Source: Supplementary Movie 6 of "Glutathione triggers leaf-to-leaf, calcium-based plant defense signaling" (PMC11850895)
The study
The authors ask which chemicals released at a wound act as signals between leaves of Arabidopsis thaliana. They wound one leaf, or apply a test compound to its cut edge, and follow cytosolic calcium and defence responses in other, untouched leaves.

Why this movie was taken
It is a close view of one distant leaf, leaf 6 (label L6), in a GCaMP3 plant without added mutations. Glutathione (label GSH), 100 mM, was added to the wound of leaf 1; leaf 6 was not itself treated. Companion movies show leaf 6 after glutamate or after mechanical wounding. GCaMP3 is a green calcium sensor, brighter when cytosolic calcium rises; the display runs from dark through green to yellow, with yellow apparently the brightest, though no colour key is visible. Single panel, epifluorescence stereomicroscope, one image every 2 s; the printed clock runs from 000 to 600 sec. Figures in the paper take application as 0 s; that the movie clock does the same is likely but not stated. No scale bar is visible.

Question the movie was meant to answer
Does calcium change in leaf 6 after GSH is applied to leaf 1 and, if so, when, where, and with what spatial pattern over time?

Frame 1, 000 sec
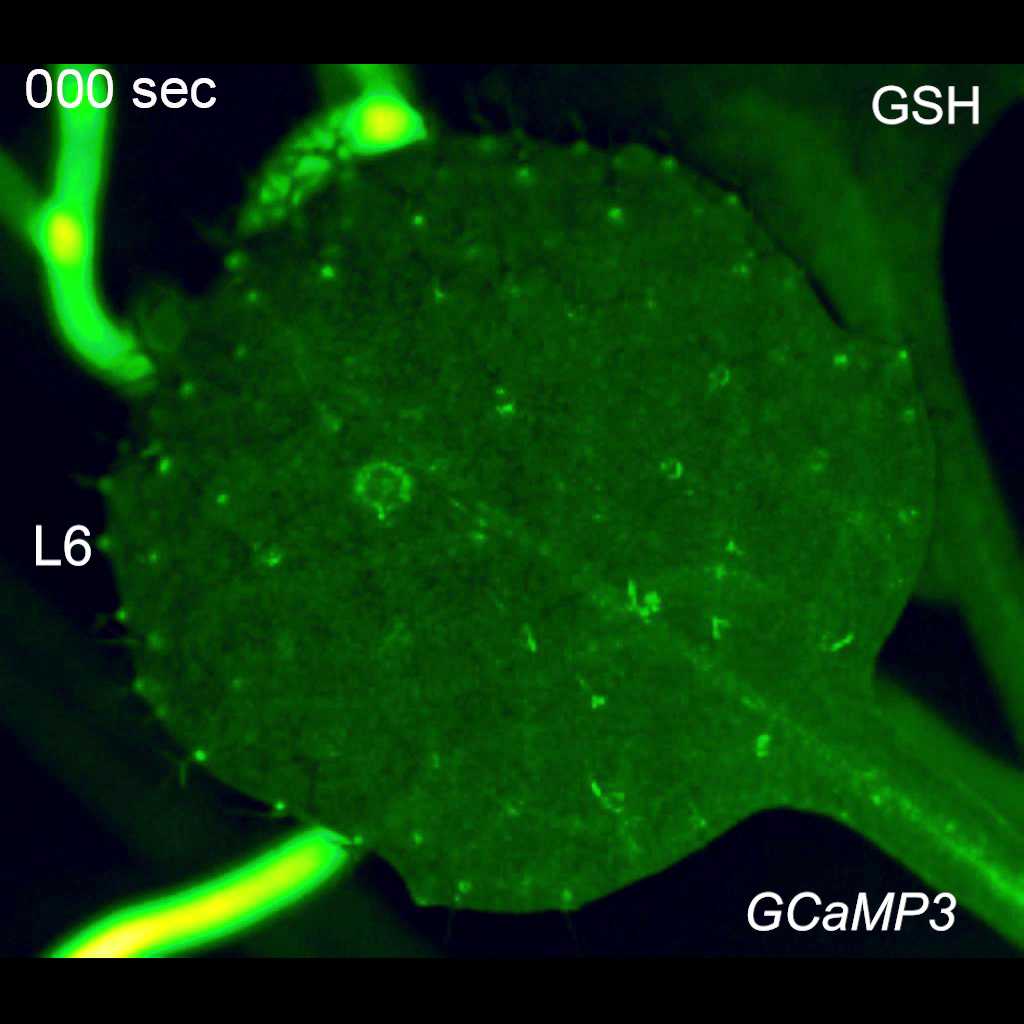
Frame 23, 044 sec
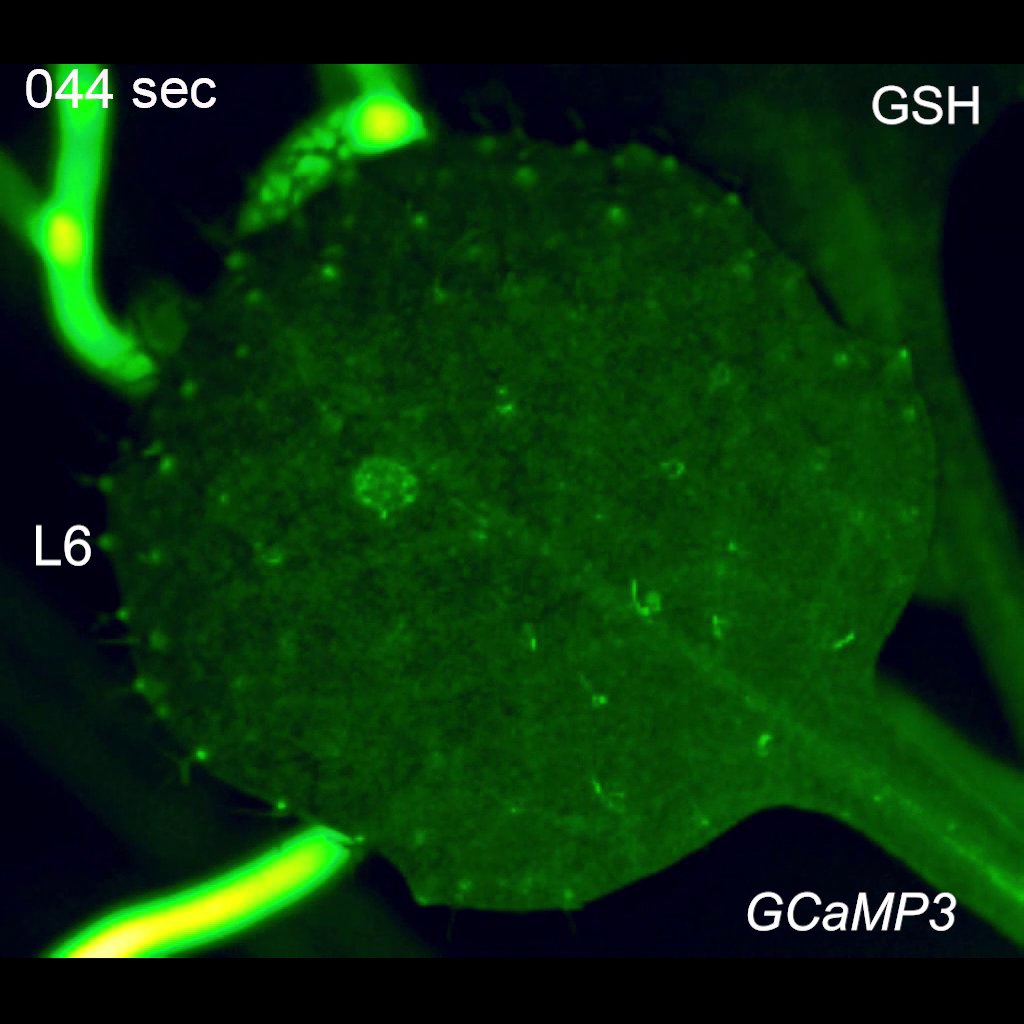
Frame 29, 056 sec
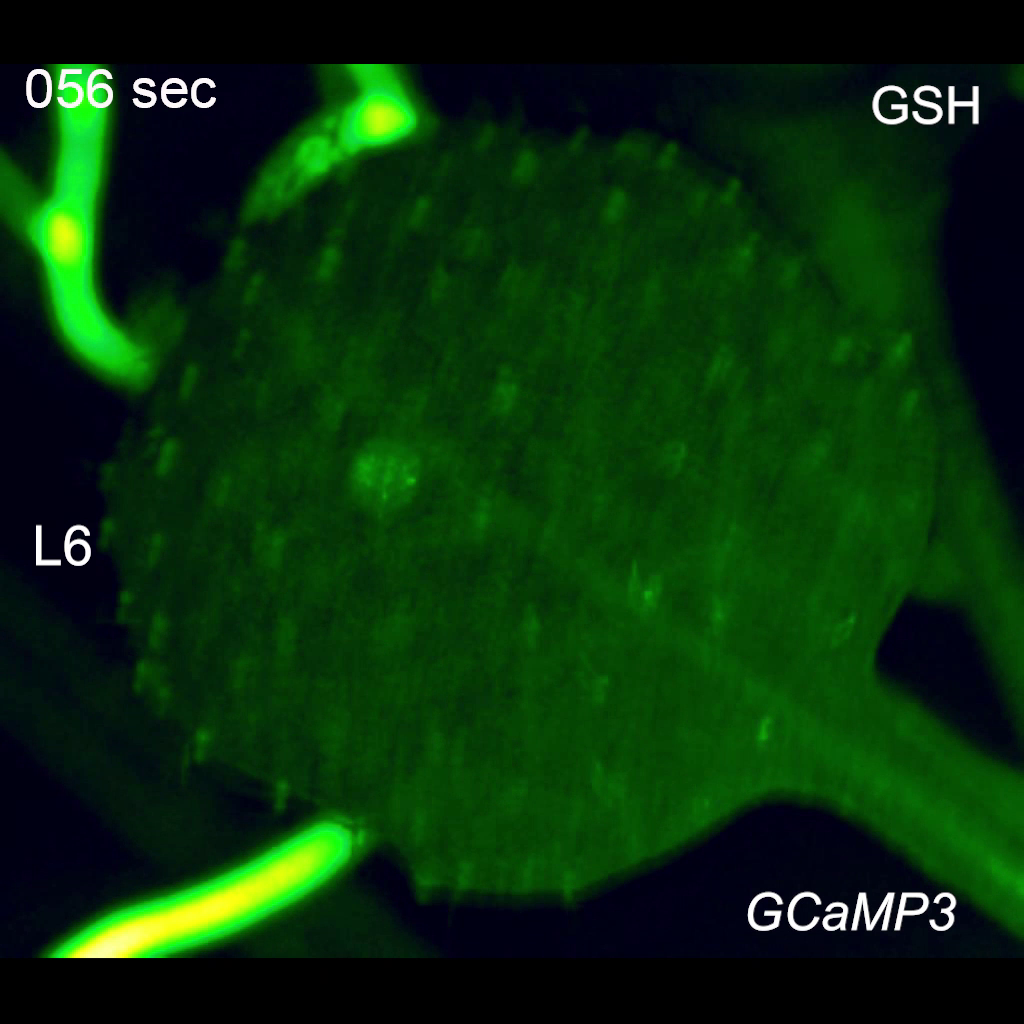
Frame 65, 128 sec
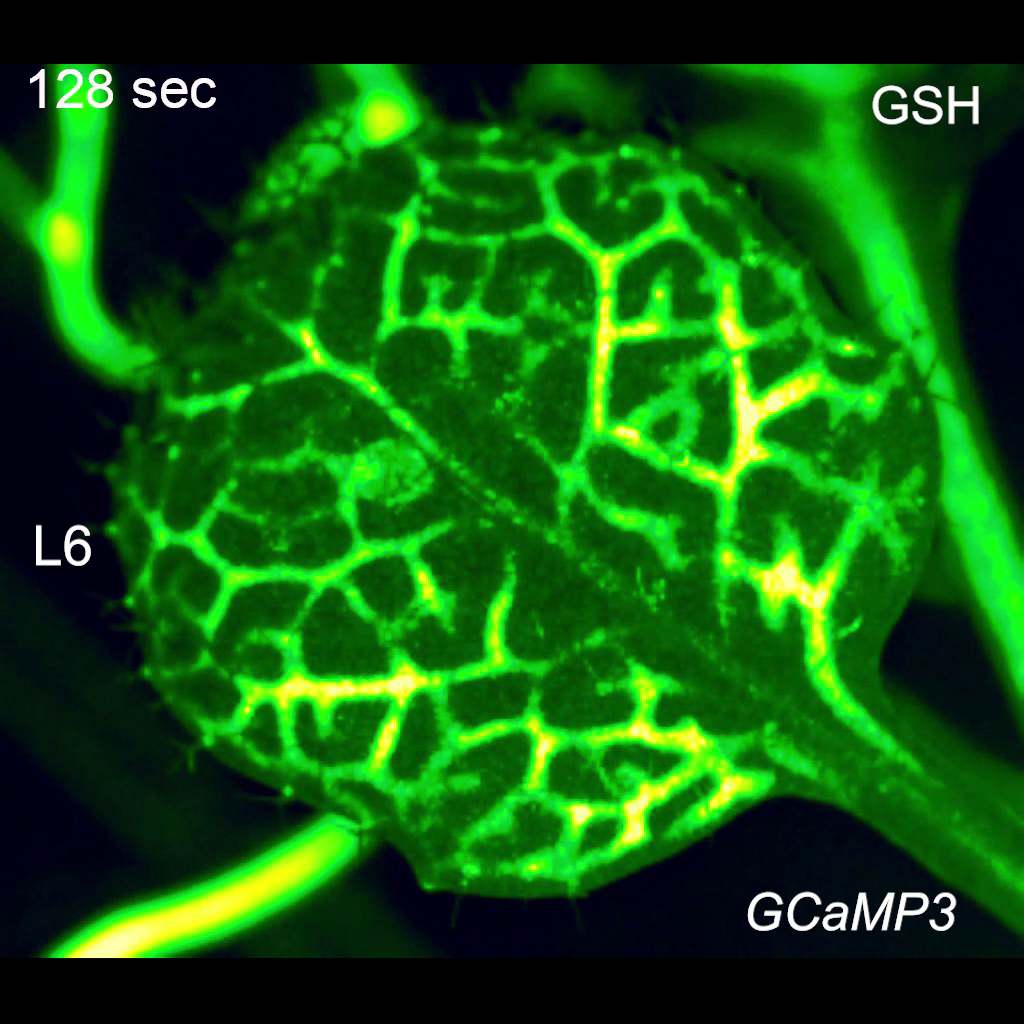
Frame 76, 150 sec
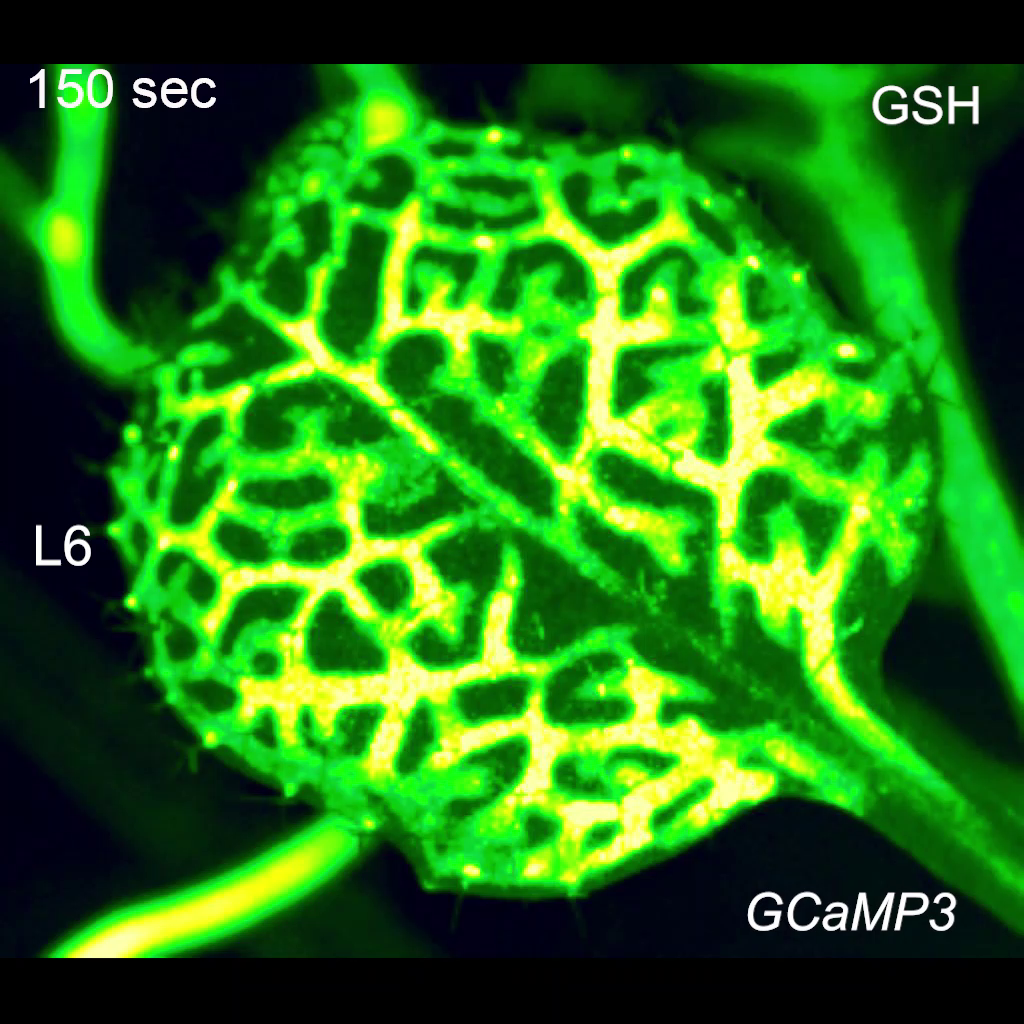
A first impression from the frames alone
Already active patch responds weakly when the systemic wave passes, as if refractory. Seen: the patch is active before any vein responds, is bright by 84-102 s, and is fading by 120-136 s as neighbouring veins light up. From about 150 to 256 s its site stays at intermediate GCaMP3 signal while mesophyll on its outer side reaches the display's top level. The notes treated the patch as separate from the wave and did not follow what the wave did there. Inference: its earlier calcium rise may have desensitised channels (GLR3.3 is a candidate), raised pump activity or depleted calcium stores, so the same leaf contains an accidental two-stimulus experiment. If so, the spread depends on each cell's recent history, not only on ligand supply. Alternatives are damaged cells, or a place near the midrib that responds weakly anyway.

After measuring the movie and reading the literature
Pre-active leaf patch is not clearly refractory
One small round patch of leaf cells already showing raised calcium still responded on time when the leaf-wide calcium wave arrived and matched similarly placed tissue for over a minute, although it ended slightly lower later, so it is not good evidence that recently active cells become unresponsive.

Before the glutathione wave reaches leaf 6, one round patch beside the midrib already has raised calcium. It is a ring with a dimmer centre at 0 s, widens slowly and fills in, faster after a leaf jolt at 46-60 s. It resembles the concentric waves that spread from a touched trichome (PMC8904797), but no touch is recorded, so its cause is untested.

The first reader saw the patch stay green while outer tissue turned yellow, and suggested refractory cells. Refractoriness needs three things: weaker than matched tissue, tied to the patch outline, and repeated in other pre-active tissue.

First, what speaks for it. After the main front has passed, the patch ends lower than matched tissue: late peak 399 against 455 and 471, lower in 29 of 30 bins on both sides. It also adds less calcium than all 15 translated controls. Starting high partly explains the smaller rise, but position does not explain the lower late peak.

What speaks against it. In the window the reader described, 150-260 s, the patch is as bright as or brighter than tissue at equal distance from veins and midrib: mean 310 against 265 and 285, lower in 9 and 14 of 30 bins. Its outline stands out at 84 s but is within chance for 300 placements at 178-290 s. The wave crosses without delay. The patch does not fade at 120-136 s, and its vein-facing edge reaches yellow.

The other movies do not repeat an attenuation. In Movie 8, tissue active about 50 s before the wound wave peaks higher than matched tissue (530 against 453, lower in 3 of 22 bins), with a clipped display. In Movie 7, after drift correction, one early patch is higher (0 of 16 bins lower) and the other lower (4 of 4), but only a tenth of the latter could be matched.

The paper describes direction of spread along veins. The patch is visible, unlabelled, in Supplementary Fig. 12a; Figs 2 and 4 and Supplementary Fig. 5 do not resolve it. Refractory calcium responses to repeated stimuli are already reviewed (PMC13164986).

Conclusion, for one patch in one leaf: the pre-active event is genuine and probably ordinary, and its apparent weakness at 150-256 s is mostly position. A mild late shortfall remains unexplained. Linear raw fluorescence, with a trichome touched at set intervals before GSH, would settle it. GLR3.3 desensitisation, pumps and stores are not tested here.

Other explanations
1. Mild refractoriness (desensitised GLR3.3, pumps, stores). For: smaller added rise, lower late peak in 29 of 30 bins, and one poorly matched Movie 7 patch lower. Against: no delay, equal or higher level at 150-260 s, Movie 8 and the fully matched Movie 7 patch higher, and the dim patch centre rises again. About 20%. Mechanism untested.
2. Different layers: early event in epidermis, wave in mesophyll, summed in widefield. For: the north half stays above its surround. Against: the added rise should then be full. About 5%.
3. Damaged or sensor-poor cells. Against: the patch expands, rises again, and reaches yellow at its edge. About 3%.
4. Drift or repeated frames. Against: no repeated frames; motion mainly 46-60 s; results hold for 6 px mask moves. About 2%. Display compression remains a limit for all amplitudes.

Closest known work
Nearest: PMC8904797 (opened, passages): flicking one trichome launches a concentric GCaMP3 calcium wave at about 1.0 um/s. Same: round slow local event in an Arabidopsis leaf. Differs: deliberate stimulus, and no systemic wave arriving on top in the passages read.
PMC13164986 (opened, passages): review of refractory calcium responses to a repeated identical stimulus. Same idea; here the two stimuli probably differ.
PMC9586480 (opened by word search): amino-acid-driven GLR3.3 waves; no match for refractory or desensitised.
PMC10511701 (abstract only): leaf-tip touch raises calcium in trichomes.
PMC11850895 (source, opened): spread pattern only.
Left as new: only the unexplained late shortfall in one patch.

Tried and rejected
Comparison with outer mesophyll: distance to vein and midrib differ. Movie 8 matched by x-position only gave mixed results, pre-active tissue lower in 4 of 7 bins; veins and margin confound it, so replaced by matching on both. Movie 7 with uncorrected masks (476 vs 470) withdrawn: the leaf drifts about 45 px, and corrected masks split the two patches. Fading at 120-136 s: not found. The jolt as sole cause: rejected, since the core was recovering beforehand.

